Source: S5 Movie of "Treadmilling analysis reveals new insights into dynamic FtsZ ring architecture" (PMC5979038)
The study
The authors place purified, membrane-targeted versions of FtsZ, a GTP-hydrolysing tubulin homologue, on supported lipid bilayers made from E. coli lipids. They test how protein density, free magnesium, GTP hydrolysis and the position of the membrane anchor affect its organisation. No cells are present.

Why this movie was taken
It compares two proteins to examine the role of GTP hydrolysis. Left panel: FtsZ-YFP-mts, with YFP and a membrane-targeting sequence at the C-terminus. Right panel (T108A): the same construct with threonine 108 replaced by alanine, a variant used for its diminished GTPase activity. Grey-scale signal is YFP fluorescence seen by TIRF microscopy, so brightness reports FtsZ at or very near the membrane. Both recordings start right after GTP addition. The frame interval, protein concentrations and scale are not stated for this movie; time-lapses in the paper were generally taken every 3 or 10 s. No clock or scale bar is given.

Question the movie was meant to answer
How does the FtsZ signal on the membrane change in form, amount and motion after GTP addition, and does it differ between the two proteins?

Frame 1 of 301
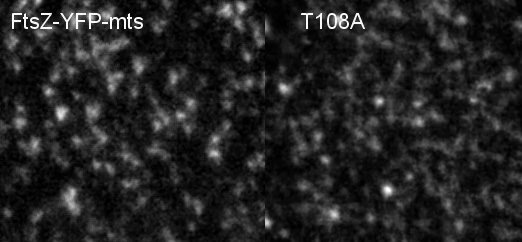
FtsZ assembles head to tail when it binds GTP, and the active site for hydrolysis forms where one subunit meets the next. Hydrolysis weakens that contact, so in other work subunits leave one filament end while others join the opposite end. This treadmilling moves the polymer's pattern along the membrane without each subunit travelling. In cells, FtsA and ZipA tether FtsZ to the membrane; here the C-terminal targeting sequence does that job, so FtsZ works alone on a flat bilayer. T108A should slow GTP turnover while leaving assembly possible, which tests whether ordering and motion depend on hydrolysis.

Just after GTP addition, both proteins are already at the bilayer but show little order. FtsZ-YFP-mts lies in scattered patches and a few short, bent stretches, separated by nearly empty membrane, with no rings or long bundles. T108A forms a finer, fainter mesh of short streaks with a few compact bright foci. The patches are probably short filaments or small clusters, though single protofilaments are too thin to resolve, and the foci could be aggregates. Display scaling may differ between panels, so brightness cannot rank their protein density. One frame cannot show turnover or direction.

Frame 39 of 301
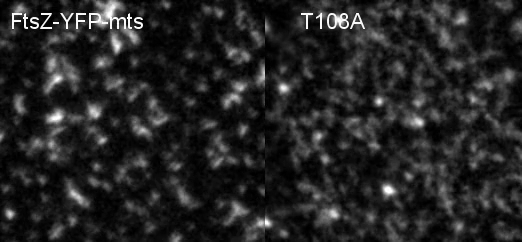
FtsZ-YFP-mts keeps remodelling its polymers on the bilayer, while T108A holds its arrangement almost fixed and slowly adds protein to it. The normal protein has sharpened from diffuse patches into short, often curved rods, but most cannot be followed even across a few frames: they appear, change shape and vanish, and the pattern loses half of its frame-to-frame similarity in about four frames. The membrane stays about as sparsely covered as before. This fits short filaments or small bundles that gain and lose subunits quickly. Whole filaments sliding or detaching and rebinding could look similar, and no steady direction or closed ring that would show organised treadmilling is evident yet.

T108A keeps its bright foci in place throughout, and nearly all of the faint mesh around them is still recognisable. Its panel has brightened by roughly a tenth, so subunits or filaments are probably joining faster than they leave. Slow GTP hydrolysis probably leaves subunit contacts intact, so polymers persist. The fixed foci could equally be stuck aggregates; the persistent mesh is the better evidence. The comparison assumes both panels share a frame interval.

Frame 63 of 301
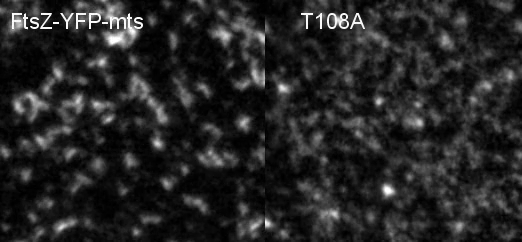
FtsZ-YFP-mts is now building longer, curved polymers, and one of them wraps into a small, nearly closed ring. Near the outer edge of its panel, a short rod bent into a hook, became an arch, and then curled round until its ends almost met. Its occupied side appeared to shift clockwise, as expected if subunits join one end and leave the other along a curved path. That is a first hint of directional treadmilling, but a single structure sampled coarsely could also be a bending or sliding filament. The curvature is probably intrinsic to the membrane-bound filaments, since no other division protein is present to bend them. Most neighbouring arcs still merge, break up or vanish within a few frames, so turnover remains fast.

T108A keeps its main foci and a recognisable fine mesh, with only slight flicker and dimming of one focus. It forms no comparable moving arcs, which supports a need for normal GTP turnover in this remodelling.

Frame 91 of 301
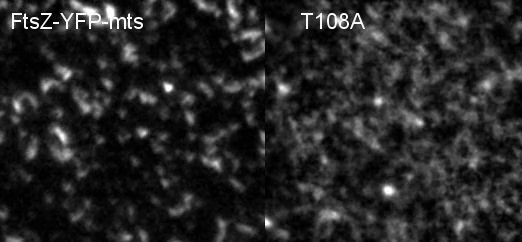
FtsZ-YFP-mts makes longer and curved polymers but cannot yet keep them, and for now it loses slightly more than it assembles. The small ring from the last note broke up within about five frames. Nearby, a curved rod became an arch by frame 72, met a second limb by 75 and was a remnant by 77. A long, thin strand and a cluster of nested arcs later formed beside the old ring site, and by now the strand has fragmented and the cluster has been reduced to a pair of short, facing arcs. The membrane it occupies has fallen by about a fifth since frame 63. Hydrolysis probably keeps weakening contacts while too few neighbouring filaments are present to stabilise a ring. The earlier hint of directional treadmilling gains no support, since no arc circulates steadily.

A compact focus appeared in the FtsZ-YFP-mts panel near frame 65 and then stayed put amid the remodelling. Fixed foci, perhaps aggregates, thus need no mutation, so they say little about GTPase activity. T108A's stronger evidence remains its mesh, which changes only gradually, forms no comparable arcs and has gained signal over the same frames. Polymer that is lost slowly would accumulate in this way.

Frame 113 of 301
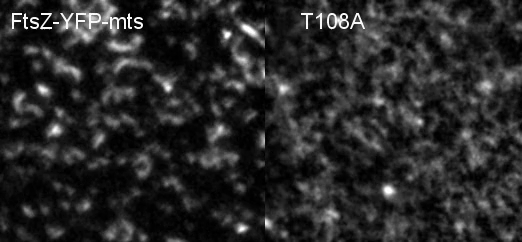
FtsZ-YFP-mts now builds longer polymers in several places at once, though it still replaces them within a few frames. Around frame 106 short rods gave way to bent strands, a wide open arc and a long wavy strand across the membrane. Most had broken up or changed shape by frame 113, when new shallow arcs and a small, nearly closed ring appeared. Slightly more membrane is occupied than at frame 91, but this only restores the cover seen around frame 63, so assembly has recovered rather than moved to a new level. Neighbouring filaments may be meeting and associating sideways; annealing of short filaments could also lengthen them. One bright, straight rod in the corner beside the T108A panel has persisted since about frame 107, perhaps a bundle. No arc circulates steadily, so treadmilling remains unproven.

T108A keeps its mesh and brightest focus. Another focus faded into the mesh while its neighbours persisted, which argues against uniform bleaching and suggests slow local loss or rearrangement. Slowed hydrolysis therefore need not mean a completely frozen polymer layer.

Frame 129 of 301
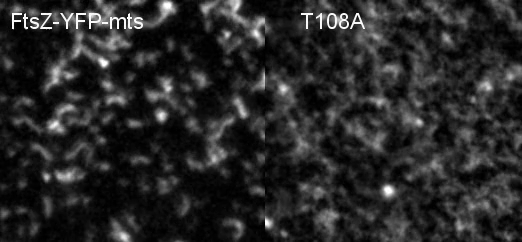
FtsZ-YFP-mts is starting to join some polymers into a connected, branched strand, while most short ones still turn over within a few frames. Under the panel's label, a shallow arc deepened into a cup and lasted to about frame 126, then gave way to flatter strands. Beside it, a bent strand thickened, gained a side arm and by frame 129 met neighbouring strands. Filaments probably survive longer where they meet and associate sideways, though annealing or chance overlap of unresolved filaments could also make such junctions.

Association does not yet guarantee stability: the straight rod beside the T108A panel thinned around frame 121 and was gone by 124, so it was not a lasting bundle, and the small ring opened into two limbs and disappeared. The cup deepened without its signal clearly circulating, so directional treadmilling remains unproven.

T108A keeps its brightest focus and recognisable mesh, with only gradual local changes and no comparable joining of strands.

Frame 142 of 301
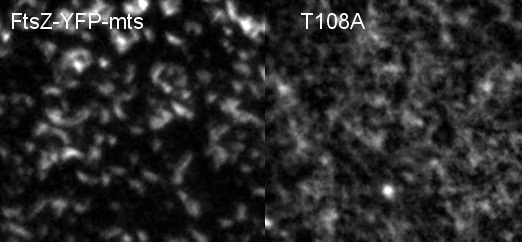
FtsZ-YFP-mts now curls its polymers into small loops more often, but the branched strand of the last note did not hold. It loosened by frame 131 and was separate rods and bent pieces by about 135, so that junction was probably a brief association or overlap rather than a step toward a stable network. A loose chain of strands across the mid-panel also broke up after frame 135. Curved polymers then took over: a low arch lasted to 142, a cup beside it from 140, and an oval loop formed by 140 but had opened by 142. Two ring-like forms have just appeared, one beside a compact focus that arrived around 129 and has stayed fixed since. Intrinsic filament curvature probably favours closure as more filaments meet, though neighbouring arcs could overlap to look like rings. None is seen to circulate.

The focus that appeared near frame 65 kept its place for over 50 frames but has now faded away. A fixed position therefore does not mean permanent binding, even if such foci are aggregates.

T108A retains its mesh and brightest focus; a weaker focus slowly dims, and no loops form.

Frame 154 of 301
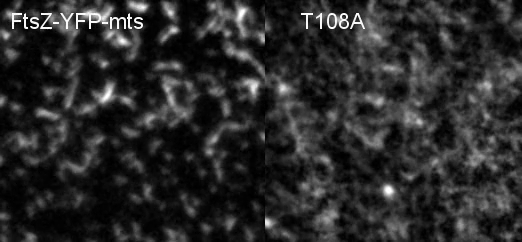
FtsZ-YFP-mts keeps some assembly sites occupied for longer than any shape at those sites lasts. Of the two new ring-like forms, the one beside the fixed focus opened into a bent strand by frame 144 and was lost. The other opened into a hook by 148 and is now an angular set of limbs. Polymer is probably replaced there faster than it disappears, perhaps because neighbouring filaments capture one another, though fresh filaments landing nearby would look similar. Across the membrane such sites are held no more firmly than earlier in the recording, so this is a standing feature rather than a new stage. Separate rods also joined into a zigzag, branched strand around 150–152, then came apart by 154 into a long rod and a bright rod with a side arm, so junctions remain brief. A long hooked strand has grown toward the T108A panel. Longer polymers occur mostly where the signal is denser, consistent with lateral encounters stabilising them, although one side of this panel is dimmer throughout and uneven illumination could contribute. No structure circulates clearly.

T108A keeps its mesh and brightest focus. A few short streaks within it look slightly sharper, perhaps slow local ordering, but none moves or curls.

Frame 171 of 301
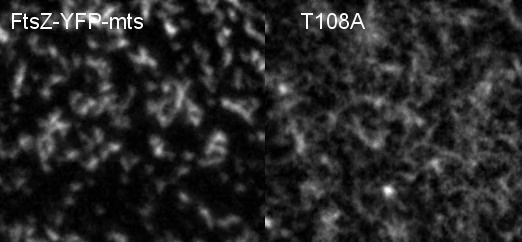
FtsZ-YFP-mts continues to turn over in crowded clusters as well as in lone rods. The angular site of the last note stayed occupied throughout: it joined a long branched strand across the mid-panel around frames 160–163, lost that link by 165, then became crossed limbs with a small loop at 168 and loops flanking a straight limb now. Nearer the T108A panel, the hooked strand straightened and fragmented; a cluster present there from about 163 has since compacted into tight, stacked arcs. Long strands thus remain short-lived while their neighbourhoods persist, probably because dense filaments recapture subunits and fragments. Uneven membrane could also favour these sites, and overlapping arcs could mimic loops. A cluster nearer the label broke up after 168, so crowding does not ensure survival. None circulates clearly.

T108A keeps its single brightest focus, but several other original foci have lost a third or more of their brightness while the mesh between them has filled in. Protein may be moving slowly from clusters into the mesh, or clusters may simply be lost. Fine curved threads around a persistent V-shaped streak look somewhat clearer, modestly supporting slow local ordering without fast remodelling.

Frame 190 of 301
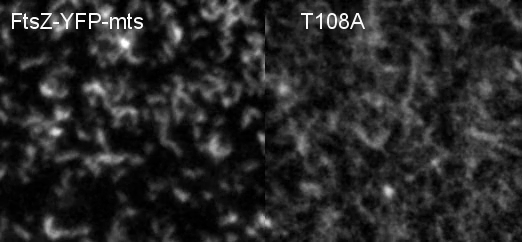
FtsZ-YFP-mts keeps feeding polymer into its established clusters, and more of it now lies in long, thin strands between them. At the mid-panel site, the crossed limbs resolved by frame 181 into one hooked strand, which reached toward the T108A panel by 184 and then gave way to a fainter tangle of thin strands. Subunits probably join some filaments while others shrink, though sliding or rearrangement of bundled filaments could look similar. The stacked arcs became a small loop by 177, a winding strand by 181, then a compact patch. An open ring near the T108A panel at 177 was lost by 181, so closure still does not stabilise the polymer. No structure clearly circulates.

T108A's V-shaped streak remains, while a long, gently curved thread has become clearer near the mid-panel. Its fine mesh still changes too little to notice from frame to frame, yet by now less than half of its opening pattern is recognisable, so even with slowed hydrolysis the layer is gradually replaced. Its brightest focus dims at 187–190 together with the whole panel, which points to a brief imaging change rather than local loss.

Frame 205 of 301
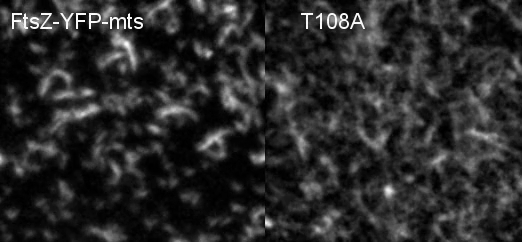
FtsZ-YFP-mts is now sustaining and reshaping individual curved polymers for slightly longer. Beneath the label, a compact bright patch drew out into a thick rod by frames 193-195, bent into a hook by 200, and is now an arch with a side limb. It probably recruits filaments that associate sideways, and their curvature bends the bundle as it lengthens. Nearby, another patch opened into an arc that spread over its top, nearly closed at 203, then reopened as an arch. The clockwise spread fits treadmilling, but no full circuit is seen, and bending could look similar. Turnover stays fast elsewhere: a long diagonal strand at 193 had broken up by 195, and a small loop present at 195-197 unravelled. Paired rods have just formed below the arch.

T108A keeps its V-shaped streak and its brightest focus. Near its lower edge, thin curved threads now outline an open, C-shaped loop that has held its place since about 193, so the mutant can adopt curvature while hardly moving. Its long curved thread has faded, but straight streaks near its outer edge sharpened, so the layer is slowly reordering rather than simply gaining order everywhere.

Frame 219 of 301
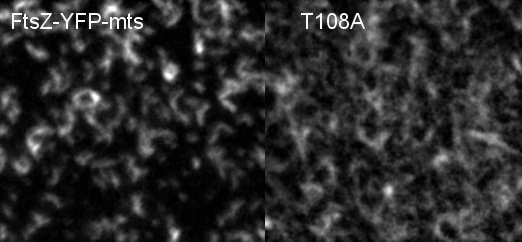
FtsZ-YFP-mts is now curling more of its polymers into small rings, and a ring can briefly hold its shape while polymers around it are replaced. Below the label, the arch and paired rods gave way to a long wavy strand by frame 214. Its far end arched over, hooked by 217 and has now closed into a ring while the strand behind it broke up. Its clockwise advance again fits growth at one end and loss at the other, but bending or sliding could also close it, and no circulation follows. Nearer the T108A panel, an angular loop rounded into a tailed ring at 210-212 and held until about 215, but was lost by 217. A patch at mid-panel became a tiny ring by 217, now a compact spot. Curvature probably favours closure, while continued turnover limits ring lifetime. The shallow arch thickened into a clump, then dispersed into thin strands.

T108A keeps its V-shaped streak, main focus and straight streaks near the outer edge. The open loop near its lower edge also persists, almost unmoved over the same frames in which FtsZ-YFP-mts makes and loses several rings. The contrast lies in the speed of remodelling rather than in the ability to curve.

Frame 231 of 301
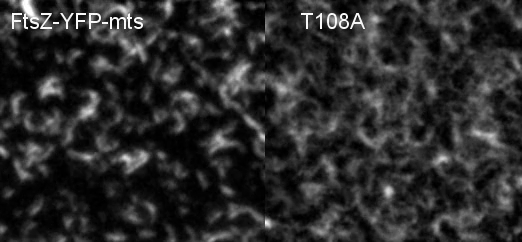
FtsZ-YFP-mts is now keeping some bright assemblies for ten or so frames by reshaping them, while thin strands still turn over quickly. The ring below the label loosened into stacked loops by frame 221, then an arch by 225 and a hook by 227, its densest part shifting clockwise from the upper side to the lower end. That again fits directional growth and loss, but rearrangement of unresolved filaments could look similar, and no full circuit follows. The mid-panel compact spot reopened as a tiny ring at 221 and dispersed after 225. A neighbouring patch condensed by 225 and has since stayed bright, and a thick rod beside the label has persisted since 223; both are probably bundles of associated filaments. Nearer the T108A panel, a rod gained side arms, and a long bent strand appeared between 229 and 231, fast enough to suggest that existing pieces joined.

T108A keeps its main focus and outer streak with only slight flicker, and the loop near its lower edge stays open in the same place. Its curved polymers change far more slowly than those of the normal protein.

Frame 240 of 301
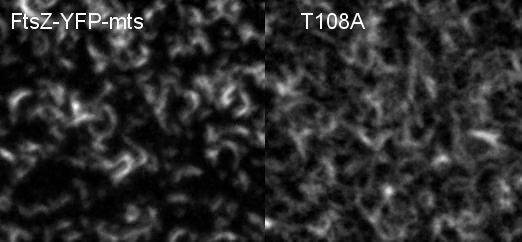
FtsZ-YFP-mts is now resolving crowded clumps into nested, curved strands, so dense sites survive by reorganising rather than by keeping one polymer. The long bent strand near the T108A panel began fragmenting by frame 233; the clump left there became a small angular ring by 235-238, then two curved limbs by 240. Just below, the rod with side arms turned into stacked arches by 237, now partly opened. The persistent mid-panel patch has resolved into folded, roughly parallel strands, which supports its being a bundle of laterally associated filaments.

An arch between these sites gives another directional hint: its densest part moved clockwise from the top to the side over 235-240. Growth at one end and loss at the other would do this, but bending or uneven overlap could too, and it completes no circuit. A strand trailing from the former hook lasted only from about 233 to 236.

T108A keeps its outer streak, and its main focus persists though clearly dimmer than at frame 190's recovery. A few straight threads look slightly sharper, and the open loop near the lower edge has begun to narrow into a hook. The mutant layer therefore rearranges, but over tens of frames.

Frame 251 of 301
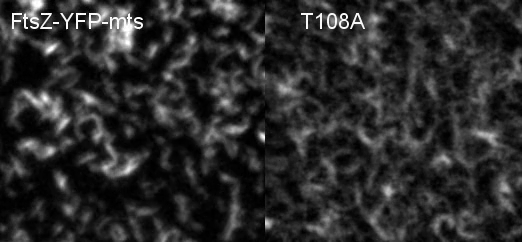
FtsZ-YFP-mts is now filling more of the membrane: the area it occupies, nearly level until about frame 240, has risen by about a fifth since then. It also keeps renewing polymer at its crowded sites, where curved polymers again extend clockwise. Below the label, a short arc lost brightness by frame 242, became a wavy double arch by 245, and now continues clockwise from an arch into a thick descending limb. Beside it, a cap seen at 249 has extended down its clockwise side into a hook whose trailing strand reaches the long-lived mid-panel bundle. Growth at one end with loss at the other would explain this, but fresh filaments joining nearby could too; neither completes a circuit. The bundle itself changed from folds to a bowl, while the nested limbs nearer the T108A panel dispersed. A long, gently curved strand, present by 246, persists lower down, so fast turnover can still leave some strands intact for several frames.

T108A gains no such cover. Its outer streak stays, a short streak has bent into a small cap, and the hook near its lower edge keeps tightening in place. Normal hydrolysis therefore seems more necessary for remodelling than for curvature.

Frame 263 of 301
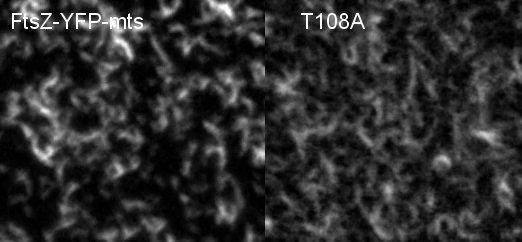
FtsZ-YFP-mts holds one polymer assembly unusually steady before remodelling it, while turnover continues around it and its cover of the membrane keeps rising. Below the label, the double arch resolved into two bright limbs joined as a fork, which kept its form from about frame 253 to 259, became a narrow angular loop by 261, and is now loosening into wavy strands. Lateral association probably slowed net loss there. Its limbs barely advanced, so the clockwise extension seen earlier did not continue. The neighbouring hook was gone by 255, and the lower curved strand broke up soon after 251. The mid-panel bundle hollowed into an oval, then by 257 a small ring that is still present now, with an arm curving out from its side and arching over it. This is one of the longest-lived rings so far, though its brightness does not clearly circulate. A larger, thin ring appeared by 259 and narrowed into an elongated loop.

T108A keeps its outer streak and its small cap-like arch in place. A tiny loop has become clearer near the label, and the hook near the lower edge has almost closed. Slow local remodelling thus remains possible with impaired hydrolysis.

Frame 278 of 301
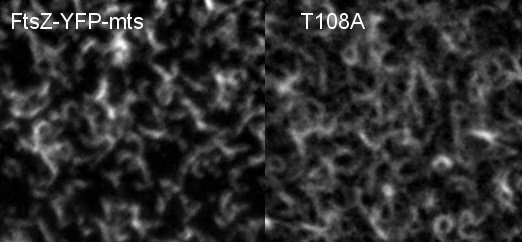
FtsZ-YFP-mts is again curling polymer at a persistent site, and growth there runs clockwise. Below the label, a descending limb gained an arch by frame 265 and closed into a narrow ring by 268. It reopened as a cup whose thin end swept under and up the opposite side between about 270 and 275, then collapsed into a compact patch. Its densest side barely moved, so subunits or filaments probably joined the advancing end while a bundled limb stayed put; true circulation is still not shown. The small mid-panel ring lasted until 266, about ten frames, and was then drawn into a wider ring at 267–270 that was gone by 272. Elsewhere the elongated loop fragmented by 268, and a ring near the T108A panel became a bright cluster, then dispersed.

T108A is slowly gaining curvature. Near its lower edge, the tightening hook has closed into a clear ring that stays in place, and more of the mesh resolves into small loops. Progressive refocusing is unlikely to explain this, since the fineness of the whole layer hardly changes. Ring closure therefore probably does not need normal GTP turnover, whereas rapid replacement and reshaping apparently do.

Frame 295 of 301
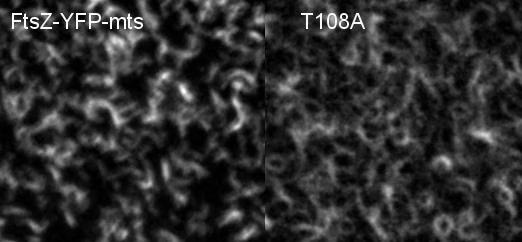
FtsZ-YFP-mts now builds a wider ring, but cannot hold it closed, while its curved strands cover more of the membrane than at any earlier point. At mid-panel, a faint loop widened and became clearest at 289, its upper arc brightening toward the clockwise side. By 292 it had split into a short, bright rod on that side and a separate limb opposite; the rod then barely moved. Directional growth could explain the shift, but the break argues against sustained circulation, and uneven recruitment or loss of filaments would look similar. The compact patch below the label stayed dense until it resolved into parallel limbs between 288 and 292, supporting lateral bundling, yet it had partly dispersed by 295. Bundling therefore delays loss rather than preventing it. Near the T108A panel, a bowl-shaped strand gave way to a long hooked one, now shortened.

T108A keeps its ring, cap-like arch and outer streak in place, and a bright patch near its outer edge also holds its form. Its cover of the membrane shows no matching rise, so the two proteins now differ in their course as well as their speed.

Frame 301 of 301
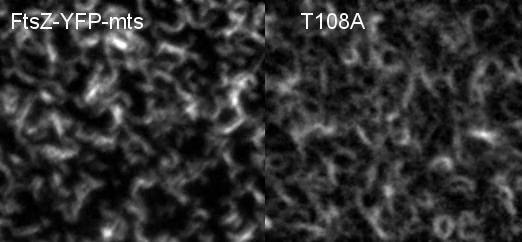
FtsZ-YFP-mts ends the recording still exchanging polymer rapidly, with no lasting rings. The arch at mid-panel lost its upper curve by frame 297 while its clockwise limb survived as a stub. Beside it, a bright spot at 298 drew out into a narrow, two-limbed loop and then a rod, probably as filaments associated sideways. The rod left by the split ring crept clockwise and outward before spreading into a patch by 301; growth with trailing loss or sliding would both fit. The hooked strand near the T108A panel persisted.

T108A keeps its ring, cap-like arch and outer streak over these frames.

Since GTP addition, the normal protein has gone from sparse patches to denser, constantly reshaped curved strands, with most of the gain after about frame 240. T108A gained most of its signal by about frame 160, then rearranged: hardly any of its opening mesh is recognisable now, yet the change took well over 100 frames, against a few frames for the normal protein. Small loops formed along the way and stayed put. GTP turnover thus probably drives rapid remodelling rather than curvature itself; sustained circulation of a single ring was never shown.

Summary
FtsZ polymerises with GTP. Hydrolysis at subunit contacts weakens them, so filaments can lose subunits while others join; the targeting sequence holds them on the bilayer. No clock is given, so times are frame numbers.

At frame 1, FtsZ-YFP-mts lay in sparse patches and T108A in a faint mesh with foci. By frame 39, FtsZ-YFP-mts formed short rods that vanished within a few frames, while T108A barely changed. From about frame 63, FtsZ-YFP-mts made longer arcs and transient rings, and by 129 some strands met in brief junctions. Crowded sites outlasted the shapes within them, probably because neighbouring filaments associated sideways. Its cover of the membrane stayed near 15% until about frame 200, then climbed, mostly after 240, to about 27% at 301, still turning over.

T108A brightened by over a third by about frame 160 and then levelled off. Its mesh looked fixed over tens of frames but was slowly replaced, so little of the opening pattern remained at 301. A loop seen near its lower edge from 193 tightened into a lasting ring by 278. Normal GTP turnover thus probably drives rapid remodelling more than curvature itself.

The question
Largely answered. Form: FtsZ-YFP-mts changes from patches (frame 1) to short rods (39), briefly joined strands (129) and a dense field of curved strands (251, 301); T108A changes from a mesh with foci to a more connected mesh with small loops. Amount: T108A signal rises early, FtsZ-YFP-mts signal late. These trends hold within each panel; the two cannot be compared in absolute terms because concentrations and display scaling are unknown. Motion: FtsZ-YFP-mts loses half of its frame-to-frame similarity in about four frames, T108A only after well over 100. Averaged over ring-like sites, FtsZ-YFP-mts signal shifts weakly but consistently clockwise from about frame 180, several times more than T108A. That fits directional treadmilling, but no single ring was followed through a full circuit. Linking the difference to hydrolysis relies on the mutant's known defect and a shared frame interval. In the same kind of assay another variant with little GTPase activity, D212G, also formed static rings (PMC7320174).

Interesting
1. T108A forms rings that stay in place (loop from 193, closed by 278). Curvature may be intrinsic to the filaments, with turnover needed for motion rather than closure. Fairly sure: closure is gradual, overall sharpness hardly changes, and another movie of this study shows T108A rings without apparent rotation. Test: add a slowly hydrolysed GTP analogue to the normal protein, and image both by electron or super-resolution microscopy.

2. FtsZ-YFP-mts arcs extend clockwise (205, 219, 231, 240, 251, 278), and the field as a whole shares this bias late in the recording. Filaments may bind the membrane in one orientation, giving growth a handedness. Moderately sure of the bias, less of its cause, since bending or sliding could mimic it. Test: faster imaging with single labelled subunits to separate treadmilling from sliding, and moving the anchor to the other terminus.

3. The two proteins load the membrane on different schedules: T108A early, FtsZ-YFP-mts late. Slow subunit loss may let T108A accumulate at once, whereas the normal protein may need enough neighbouring filaments before gain outpaces loss. Moderately sure of the timing within each panel, unsure of the cause, because the starting concentrations may differ. Test: repeat both at matched concentrations with calibrated intensity, and measure recovery after bleaching early and late.

